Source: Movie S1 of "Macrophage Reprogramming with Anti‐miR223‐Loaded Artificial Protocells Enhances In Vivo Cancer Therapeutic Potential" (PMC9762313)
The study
The authors make artificial protocells, small capsules with a cross-linked protein-polymer membrane, and inject them into zebrafish to test whether they can carry cargo to innate immune cells.

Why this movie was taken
It belongs to the pilot injections, before any anti-microRNA cargo was used. Dextran-containing protocells about 2 µm in diameter were injected into the bloodstream of a zebrafish larva at 2 days post-fertilization, and the caudal vein was filmed live by confocal microscopy 24 h later. The larva is probably of the transparent casper line, as in the matching figure. Green is FITC on the protocell membrane; grey appears to be the transmitted-light view, in which red blood cells can also be seen. Single panel; the matching figure is a single optical slice. The printed clock runs from 0.000 to 6.282 s, which with about 350 distinct frames suggests about 18 ms between them; many frames in the file are duplicates. No scale bar is visible in the frames supplied.

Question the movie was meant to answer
How do injected protocells behave inside a blood vessel, compared with the red blood cells there?

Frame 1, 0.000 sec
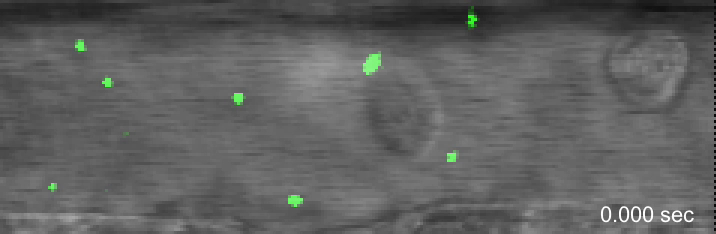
The caudal vein carries blood from the tail back toward the heart, and here it crosses the field as a lumen between two endothelial walls, about three days after fertilization. In zebrafish its red blood cells are nucleated and still flexible. The heartbeat drives them along, usually faster mid-lumen than beside the wall. Macrophages and scavenger endothelial cells of this vein are known from other work to remove foreign particles from blood.

The experiment adds protocells, whose FITC-labelled membranes mark them, and asks whether they travel with the red blood cells or stick, clump or get captured.

A day after injection, protocells are still present within the vessel: about eight distinct FITC spots are scattered across the lumen and near its walls, with no large aggregate or blockage. Most are roughly a fifth the width of the blood cells, as expected for 2 µm capsules. An oval cell in mid-lumen is probably a red blood cell, and the larger, elongated FITC spot at its edge may be two protocells together or one smeared by movement during the scan. A rounder, more textured cell lies near the opposite-to-tissue wall and could be a leukocyte or a red blood cell seen at another angle. One frame cannot show which protocells are flowing and which are attached.

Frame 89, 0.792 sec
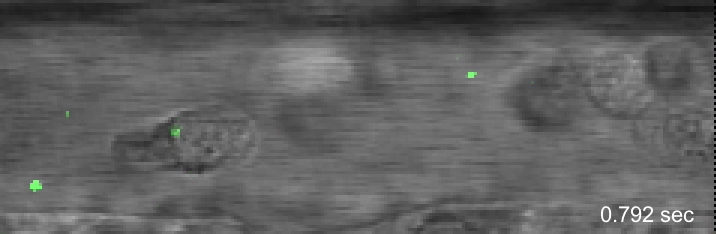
The blood in the vein moves in a regular pulse, and the protocells move with it. Six times within this 0.8 s of clock time the flow slows, often almost to a stop, with red cells creeping only a tenth to a quarter of a cell length between views (0.252-0.270 s, 0.378-0.396 s). It then surges, and most of what is in view is replaced within a step or two. The steps that can be followed go one way. Each cycle is probably one heartbeat, since heart-driven pulses reach the trunk veins in zebrafish [PMC8589177]. The heart beats only about 171 times a minute at this age [PMC13262856], however, so the printed clock may understate the real time. The endothelial walls stay put and no FITC spot holds its position through a cycle, so nothing in this optical slice shows firm attachment.

The red blood cells are discs and ovals in the slow spells but narrow and slanted in the surges, as the capsules are, so scan skew in fast plasma probably adds to any real bending. The textured round cell I considered a possible leukocyte has been carried off, and many passing cells share its texture, so a red blood cell is likelier. One protocell now overlies a tailed cell, but this could be a chance overlap in depth. The drop to about four spots probably reflects uneven passage through the thin slice, not clearance.

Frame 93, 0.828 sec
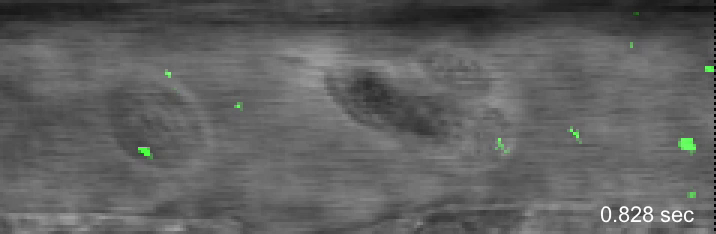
The blood leaves a near-standstill and carries protocells and red blood cells downstream together at similar speed. The direction should be toward the heart, although no landmark here confirms it. Over the first 18 ms, the tailed cell advances about three-quarters of a cell length, and the protocell over it keeps almost exactly the same position on the cell. This weakens a brief chance crossing, but does not prove binding, since capsule and cell could share a streamline at different depths. Nearby free protocells appear to keep pace too.

In the next 18 ms the tailed cell leaves, and the trailing cells seem to advance roughly twice as far, which probably reflects a heartbeat surge. Their changing profiles make that match tentative. About ten FITC spots are now in view, as flow brings in more capsules, including a large spot upstream that could be a small cluster. None visibly sticks to the endothelium.

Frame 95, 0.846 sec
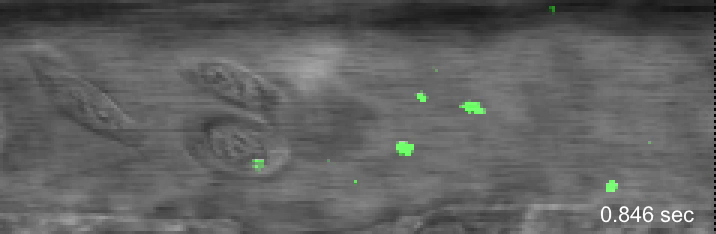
The flow seems to be speeding up, consistent with a heartbeat surge, and the protocells in mid-lumen are keeping pace with the red blood cells. If I match them by arrangement, the trailing trio of blood cells and the large FITC spot behind it have both moved roughly two and a half cell lengths downstream in 18 ms, further than in either earlier step. That spot still looks compact, so if it is a small cluster, this shear has not visibly broken it up.

One protocell again overlies the lower cell of the trio, near its upstream rim. If it is the one that was there before, this is another case of capsule and cell moving together, but it still does not show binding.

Near the lower wall, a protocell may have advanced less than a third as far as those in mid-lumen. That would fit slower flow beside the endothelium, although it could instead be a newcomer. I see no firm adhesion to the wall and no uptake by a cell.

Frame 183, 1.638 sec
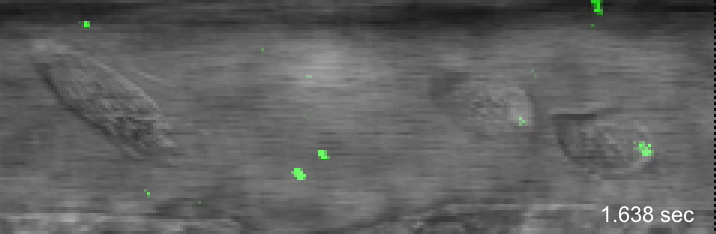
The vein keeps delivering protocells and red blood cells in pulses, with six more slow spells about 0.13 s apart, and most of the capsules travel free in the plasma. The red cells come singly, in small groups or not at all, yet protocells keep passing even through the cell-free gaps, so their transport does not depend on riding on a red cell.

The slow spells let single capsules be followed. At 1.044-1.080 s a large FITC spot over a round cell slides from its upstream side toward its downstream side, moving further than the cell, which argues against engulfment or firm binding. Near the lower wall, a capsule creeps about a tenth of a red-cell length between 1.44 and 1.46 s, then advances about a half, just under one and two lengths in the next three steps. It therefore almost stops without being held.

Two red cells now have FITC signal at the upstream end, as one did before. This could be loose contact, capsules trailing in the cell's wake, or overlap in depth. Many capsules become short streaks slanted the same way as the elongated cells, then look compact again, probably because pulsing flow shifts them during each scan.

An upright FITC spot at the upper wall is seen there in this view only, so lasting adhesion remains unsupported.

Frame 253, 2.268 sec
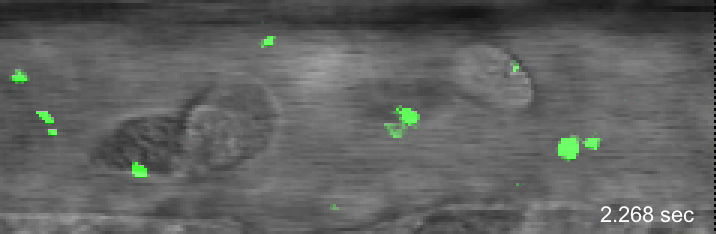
The blood still carries protocells as free passengers beside the red blood cells, through five more pulses. Red cells and capsules are slanted together in the surges, near 1.94, 2.05 and 2.20 s, and compact together in the slow spells between them, near 1.97, 2.11 and 2.24 s. Their shared change fits scan skew better than real stretching, though red-cell orientation also contributes. At 2.27 s the flow is already picking up again, as the large FITC spot has just advanced a little over one red-cell length.

Protocells overlie red cells at the upstream tip, mid-body or lower edge, so trailing in the wake cannot explain every pairing. One red cell keeps its FITC spot at the same place on its upstream rim in three views, from 2.232 to 2.268 s, while both move about two cell lengths; this could be contact or a shared speed. Most capsules are still clear of any red cell.

The large FITC spot with a smaller neighbour, and an irregular group in mid-lumen, suggest small clusters or mixed capsule sizes without blockage. The spot I thought might be lodged at the upper wall has gone. Another capsule there creeps at 2.09-2.12 s and then speeds away, so capsules slow at the wall without being held.

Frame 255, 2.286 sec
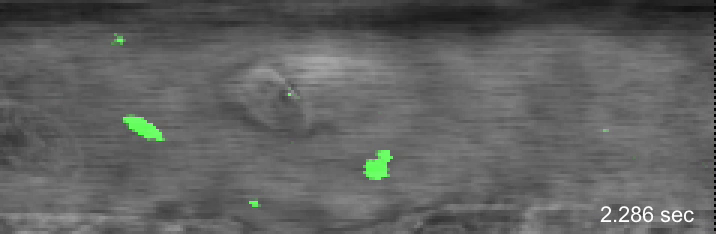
The blood now shows the layered flow expected in a small vein: fastest in mid-lumen and slower toward both endothelial walls. If I match objects by height and arrangement, the irregular protocell group near the centre moves about 3.5 red-cell lengths downstream in 18 ms, a red cell slightly above it about three, the large FITC spot below it about 2.5, and the spots near the upper and lower walls only about two and one. Each protocell therefore seems to take the speed of its own plasma layer, and even the wall-side ones keep moving, so slowing there need not mean adhesion. The large spot's step has about doubled since the one before, as the flow leaves its slow spell.

The large spot and its small neighbour stay together but draw closer, as shear would do to a loosely associated or merely adjacent pair. The red cell keeps its faint FITC spot on the upstream rim for a fourth successive view, and both have shifted together toward mid-lumen. Such steady pairing over about five cell lengths is the strongest sign of contact so far, though binding is unproven, since the two could still share a speed at different depths.

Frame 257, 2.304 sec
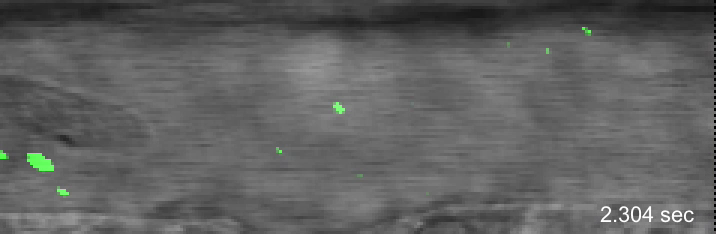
The blood has carried nearly everything in the slice several cell lengths downstream in 18 ms, and the protocells went with it. The large FITC spot may have moved about four and a half red-cell lengths and the spot near the lower wall about two and a half. That would fit faster flow than in the last step, with the wall layer still lagging.

These matches are fragile. The red cell now leaving the field lies closer to mid-lumen, yet it would have moved only about two and a half lengths if it were the earlier one, so it is probably a newcomer. It carries no clear FITC spot, so it neither supports nor rules out lasting attachment.

The large spot's neighbour is no longer distinct; separation, merging by scan skew or a mismatch could explain this. New small spots, including three near the upper wall, show continued delivery. No capsule visibly stays at the endothelium.

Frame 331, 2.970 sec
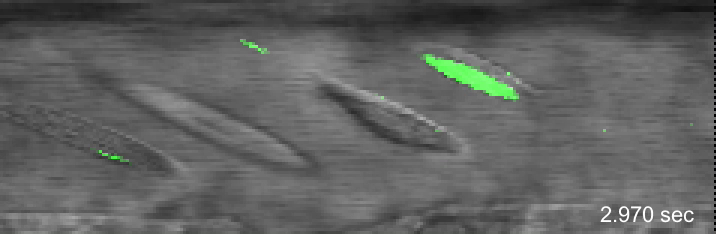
The vein brings in by far the largest FITC-labelled body so far, about three times the length and thickness of the small protocell streaks here and roughly half to two-thirds as long as the neighbouring red cells. Scan skew in the surge lengthens both, but its area is still about 2.4 times that of the largest FITC body seen before. It could be a tight cluster or an oversized capsule. A pale outline alongside may be its own edge, a red cell overlapping it, or a leukocyte that has engulfed capsules. A single passing view cannot separate these, and nothing shows blockage.

Before this, protocells again travel through largely cell-free plasma, then red cells arrive in bunches. Capsules overlie red cells at opposite rims, which favours chance overlap or brief contact over one preferred attachment site.

The pulse goes on through five more cycles. Cells and capsules are compact in the slow spells, near 2.38, 2.50, 2.63, 2.77 and 2.90 s, and slanted in each surge between them, as near 2.46, 2.59 and 2.85 s; the large body arrives in the next surge. No capsule stays at the endothelium.

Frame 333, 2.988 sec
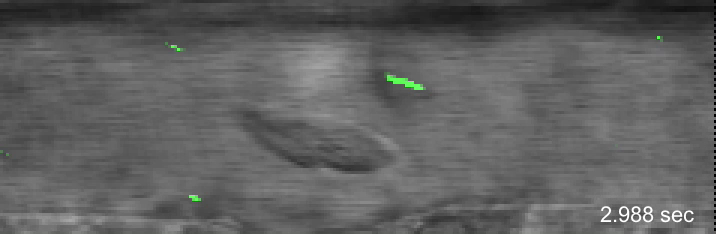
The blood sweeps the large FITC-labelled body out of view within 18 ms, so that body was moving with the stream and was not held at the endothelium by a wall-attached phagocyte. Its passage leaves open a tight cluster, an oversized capsule or a circulating leukocyte carrying capsules. The streak now near its former position is less than half as long and much thinner, so it is probably a different protocell or small group.

The red cells also appear to have been replaced: three were in view, and the one now in mid-lumen matches none of them convincingly in position and appearance. This turnover, with the profiles still slanted, fits the fast phase continuing.

About five FITC spots remain, most in cell-free plasma and none clearly on the red cell. The one near the lower wall is short but as drawn out for its size as the others, so its shape gives no sign of slower flow there, and a single view cannot show whether it is moving.

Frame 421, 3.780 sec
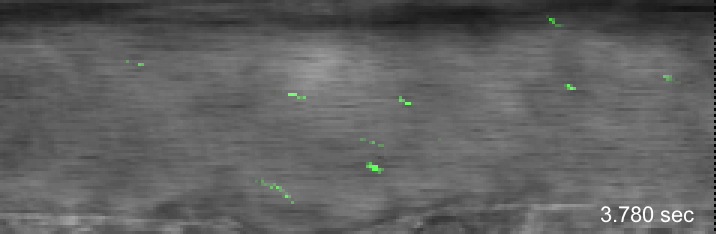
The vein passes from bunches of red cells to plasma with none in this slice, while protocells keep arriving. About four or five red cells come through together near 3.02 s and again near 3.42 s, with one or two at a time between and afterward until a last group near 3.73 s. At 3.78 s roughly eight or nine FITC spots remain, spread across the lumen. This again supports transport by plasma rather than by riding on red cells.

While red cells are passing, capsules overlie them at mid-body, along an edge or at one tip, so no single attachment site is favoured.

A large, bright capsule creeps along the upper wall from 3.53 s, covering as little as a quarter of a red-cell length in one step, then speeds up and is gone by 3.60 s. It therefore slowed at the wall without being held. A spot now overlies the upper wall margin; one view cannot distinguish lodging from passage or overlap.

Six more pulses pass. Red cells are rounded in the slow spells, such as 3.15-3.17 and 3.42 s, and slanted in the surges, such as 3.24 and 3.38 s. Slant therefore tracks the pulse, although cell orientation and capsule size also affect single profiles.

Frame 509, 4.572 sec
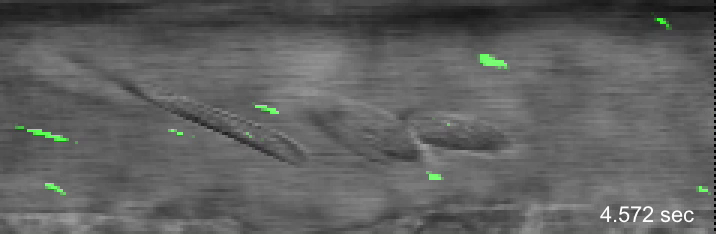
The vein carries another bunch of red cells through and then a smaller train, while protocells keep arriving in the plasma around them, over six more pulses. Red cells fall to one near 3.94 s, rise to about four or five near 4.03 s, remain several until about 4.27 s, fall to one or two near 4.34 s, then return as three or four nearly end to end in mid-lumen. At 4.57 s most capsules are clear of this train; two faint FITC specks overlie red cells, which does not show binding.

The capsule at the upper wall margin has gone, so it was not lastingly lodged. Others appear there at different places, suggesting that flowing plasma reaches into that dark margin. A large, round FITC spot near the lower wall creeps less than a fifth of a red-cell length at 4.07-4.09 s, then moves further in each of the next three steps. It slows with the pulse and is not held, as a passing cluster or larger capsule would behave.

Red cells above and below mid-lumen slant the same way, whereas shear alone should tilt them oppositely, which favours scan skew. Yet neighbours in the final train range from thin and steep to broad and nearly level, so their own orientation probably matters too.

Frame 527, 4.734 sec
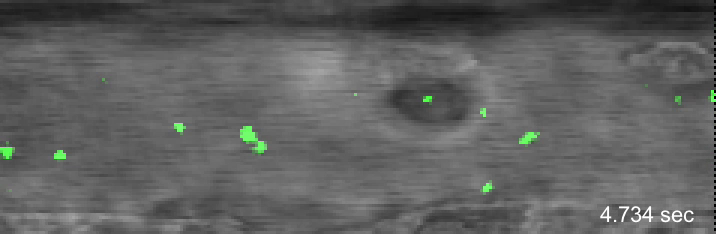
The blood flow speeds up and then slows here, and its layering is clearer because shorter steps make protocells easier to follow. Between 4.61 and 4.63 s, a recognisable pattern of capsules moves about one red-cell length in the upper-middle lumen but less than a quarter near the lower wall. In the next 18 ms the same profile roughly doubles in speed. A large FITC spot falls behind the smaller one ahead of it, which lies nearer mid-lumen, so shear is separating neighbours that were not firmly joined.

Red cells enter at 4.66 s and are slanted by 4.68 s, but by 4.73 s steps are again about one cell length or less and profiles rounder. The two slow spells lie about 0.13 s apart, the same interval as in the earlier pulses, so each is probably one heartbeat, on a clock that may understate real time.

The last FITC spot over a red cell may have shifted from its rim toward its centre, favouring overlap or loose contact.

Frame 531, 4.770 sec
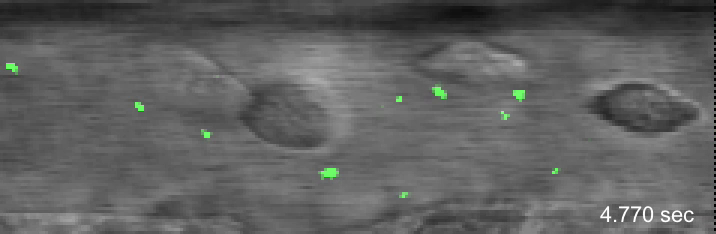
The blood accelerates out of the slow spell. Red cells advance a little under half a cell length in the first 18 ms and probably more than one in the next, perhaps the next pulse.

The slow step gives the clearest test yet of whether capsules ride on red cells. The protocell over the mid-lumen red cell slides from its centre to its downstream end, moving over half again as far as the cell, while another at the upstream rim catches up to overlap its lower edge. By 4.77 s neither overlies what is probably the same cell. The capsules therefore outran it, most likely in a faster layer at another depth. That argues against binding here and makes my earlier co-travel examples weaker evidence for attachment.

Two touching FITC spots also separate, the larger one, nearer mid-lumen, moving ahead, so shear parted loose neighbours. The capsule near the lower wall lags but keeps moving.

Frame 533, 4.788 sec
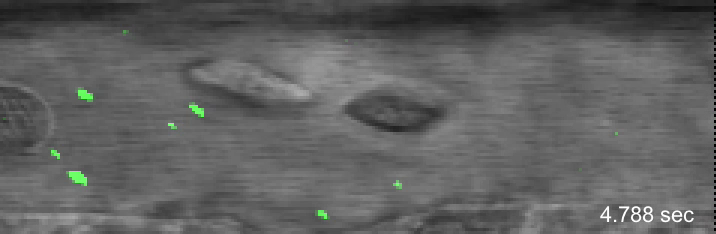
The blood keeps accelerating. If I match them by shape and arrangement, the lens-shaped dark red cell and the brighter cell ahead of it both advance a little over two red-cell lengths in 18 ms, up from one or so in the step before. This is probably the rising phase of a heartbeat pulse.

The protocells just below the bright cell go further, about three lengths, and end up well ahead of it. They also outpace the dark cell, which lies at nearly their own height, so they are probably in a faster layer at another depth. This strengthens the case that capsules travel independently of red cells. The large FITC spot lower in the lumen moves about as far as the red cells, while the capsule nearest the lower wall may cover less than one length, keeping the layered pattern.

All the compact capsules become slanted streaks together, as scan skew in faster flow would produce. None visibly stays at the endothelium.

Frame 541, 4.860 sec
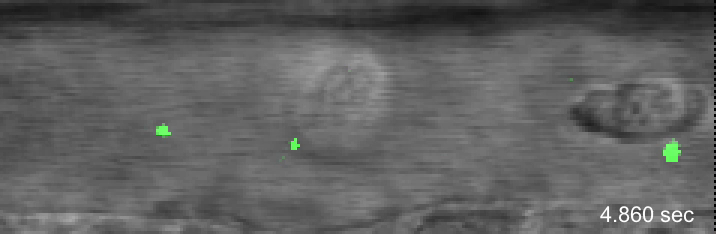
The blood probably reaches the peak of its surge and then slows sharply. At 4.824 s two red cells and the protocell beside them are drawn into long profiles with similar slant, while the endothelial walls stay unchanged; by 4.860 s a new set of cells and capsules looks rounded and upright. Small cross-linked capsules should not deform just as red cells do, so scan skew in fast plasma explains this better than stretching. Capsules near the upper wall form shorter streaks, which tentatively fits slower flow there.

The surge fits between slow spells about 0.13 s apart, like every cycle before it, so it is probably one heartbeat. That interval is too short for a normal heart at this age, which makes the printed clock the likelier fault.

A large FITC spot lies just clear of a red cell, probably another large capsule or small cluster. Near the surge the steps are too long for secure tracking, but no capsule visibly stays on a wall.

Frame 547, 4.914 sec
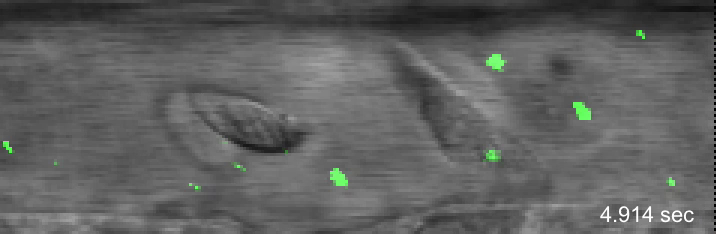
The blood leaves a slow spell and accelerates. The leading red cell advances between a quarter and a third of its length in 18 ms, then about one, then probably 1.7. Cells and capsules start rounded and end slanted, supporting scan skew as a guide to speed.

The large protocell just below that red cell almost keeps pace at first, then falls behind it as the flow quickens and ends in clear plasma. It lies nearer the wall, so shear probably separates neighbours that were not bound. A second red cell enters with FITC signal in its lower part and keeps it over the next step, but one step cannot distinguish attachment from overlap. Clear FITC spots rise from three to about nine as flow delivers more capsules.

Slow spells recur near 4.61, 4.74 and 4.87 s, continuing a rhythm of about 7.6 per second that has held since the movie began. Nothing slower underlies it, so several fluctuations per heartbeat are unlikely. A healthy larval heart is nearer three beats per second [PMC13262856], so each cycle is probably one beat on a clock that shows less time than really passed.

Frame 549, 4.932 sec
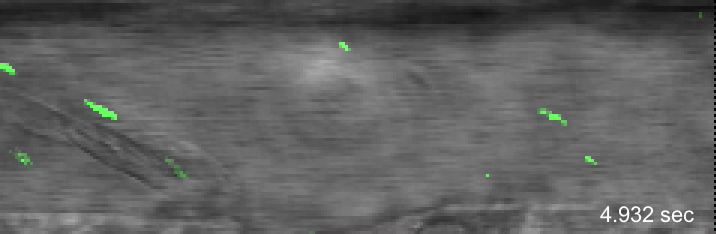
The blood is still accelerating, and the plasma upstream of one departing red cell is almost cell-free yet still carries protocells. The lens-shaped leading cell has left. If the slanted cell with FITC signal in its lower part is the one now leaving, it advanced roughly 2.5 red-cell lengths in 18 ms, up from about 1.7. The capsules have become thinner, flatter streaks, as scan skew in faster flow would produce.

That cell still carries FITC signal near its lower, trailing end, now in a third successive view. This is another candidate for real contact, but weaker than the pairing at 2.23-2.29 s, because the cell looks much narrower and the match is tentative; overlap at similar speed remains possible. The large protocell behind it, nearer mid-lumen, may have moved about four lengths and overtaken the signal on the cell, so this free capsule probably lies in a faster layer. A capsule near the upper wall appears to move less, about 2.5 lengths. None visibly adheres to the endothelium.

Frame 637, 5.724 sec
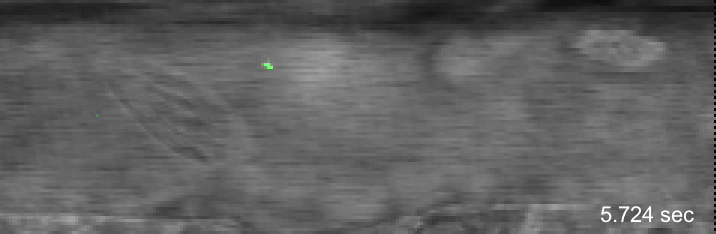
The vein passes from nearly cell-free plasma to a bunch of red cells, and then to plasma almost empty of protocells. At 5.08 s no red cell is clear, yet several capsules pass, again carried by plasma. By 5.58 s three blood cells and about a dozen FITC spots share the slice; at 5.72 s one clear spot and a faint speck remain. Such rapid rises and falls fit patchy delivery, not clearance.

Six more pulses pass at the same 0.13 s interval. In the surges, as near 5.09, 5.22, 5.35 and 5.47 s, red cells become thin and slanted, and one FITC signal becomes a long broken streak, either one fast capsule or several in file. In the slow spells, as near 5.00, 5.13, 5.27 and 5.67 s, everything looks compact and the capsules near the lower wall barely advance.

Capsules touch or overlie red cells at different rims, so binding remains unproven. A rounder, dark-rimmed cell has FITC at its edge at 5.65-5.67 s, but it is no longer clear by 5.69 s and shows no uptake. At 5.72 s a cell beside the upper wall is compact while the mid-lumen cell is slanted, consistent with slower wall flow, though orientation could contribute.

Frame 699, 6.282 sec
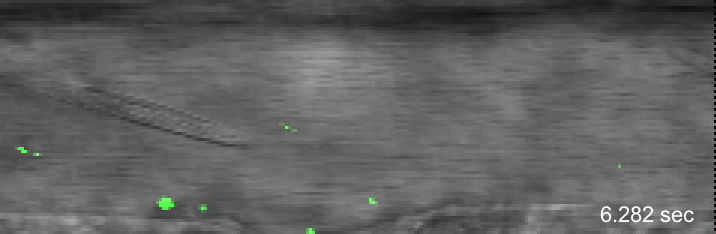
The vein ends the movie as it began, delivering protocells as free passengers in pulsing flow. At 6.08 s about ten FITC spots cross plasma with no clear red cell in the slice, again showing transport without riding on one.

Four more slow spells pass, near 5.80, 5.92, 6.07 and 6.19 s, at the same 0.13 s interval. Blood cells and capsules are compact in them and slanted in the surges between, near 5.88, 6.01 and 6.15 s, and again at 6.28 s. The last red cell is nearly twice as long as the round ones at 6.17-6.21 s are wide, so scan skew probably adds to an edge-on view.

A long FITC streak overlies a red cell's upper edge at 6.01 s, but one view cannot show binding. A large capsule near the lower wall can be followed from 6.19 s: it creeps less than a fifth of a red-cell length in one step, then goes further each time, reaching about two lengths, and in the final view it is still rounder than the mid-lumen streaks. Another at that wall's margin advances at most about a fifth of a length in the last step, so it is slow or briefly held. No capsule shows lasting adhesion, blockage or clear uptake, though a few seconds in one slice cannot exclude capture elsewhere.

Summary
The caudal vein returns blood toward the heart, and its plasma carries FITC-labelled protocells together with red blood cells. A day after injection, capsules still circulate in every part of the movie. They mostly travel free in plasma, including through gaps without a visible red cell (3.78 s, 6.08 s). Flow is layered: between 4.61 and 4.63 s, capsules in the upper-middle lumen advance about one red-cell length, those near the lower wall less than a quarter. Flow also pulses with a steady rhythm throughout, nearly stopping about every 0.13 s of clock time. Cells and capsules look compact in slow spells (4.73 s) and become slanted streaks in surges (4.82 s), probably mainly through scan skew. Shear separates neighbouring capsules near 4.63 and 4.77 s. Red cells and capsules arrive in uneven bunches, so changing counts do not show clearance. Larger FITC bodies pass at 2.27 and 2.97 s without blocking the vessel. Capsules at the walls creep in slow spells and then move on (1.44-1.51, 4.07-4.14 s). I saw no lasting wall adhesion or clear uptake.

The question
The movie answers this partly. Protocells move downstream with the red blood cells, at broadly similar speeds set mainly by their plasma layer. Shared travel is clear at 0.792-0.846 s, and layering at 4.61-4.63 s. FITC often overlies red cells, but capsules outran cells they overlapped at 1.044-1.080 s and 4.734-4.770 s, which argues against binding there. One red cell kept its FITC spot at the same place over about five cell lengths (2.232-2.286 s); that possible contact, and a weaker one at 4.896-4.932 s, remain unresolved. Long steps in the surges, changing cell profiles and one thin slice make many matches tentative, so equal speeds are not established. A few seconds cannot exclude capture elsewhere.

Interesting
1. Flow pulses about 7.6 times per clock second from start to end, with no slower rhythm beneath it. The heart beats about 171 times a minute at this age [PMC13262856], so each pulse is probably one beat and the real interval between views nearer 48 ms than 18 ms. In the authors' intersegmental-vessel movie, with the same clock step, flow pulses only about twice per second. Confidence in the rhythm is high, in the clock error moderate. Check the acquisition settings, or record heart and vein together.

2. FITC bodies vary greatly in size, the largest, at 2.97 s, having about 2.4 times the area of any other. They could be clusters, oversized capsules or circulating leukocytes carrying capsules. The size variation is clear, its cause unknown. Compare capsule sizes before injection, then image in macrophage and neutrophil reporter larvae.

3. Protocells are almost as frequent close to the lower wall as in mid-lumen, while red cells mostly occupy the middle. Plasma beside the endothelium may be poor in red cells, giving capsules access to scavenger endothelium. Confidence is moderate, because one slice may misplace the wall and slower capsules are counted more often. Map both across the lumen in three dimensions with endothelial and red-cell reporters, using size-matched inert beads as controls.

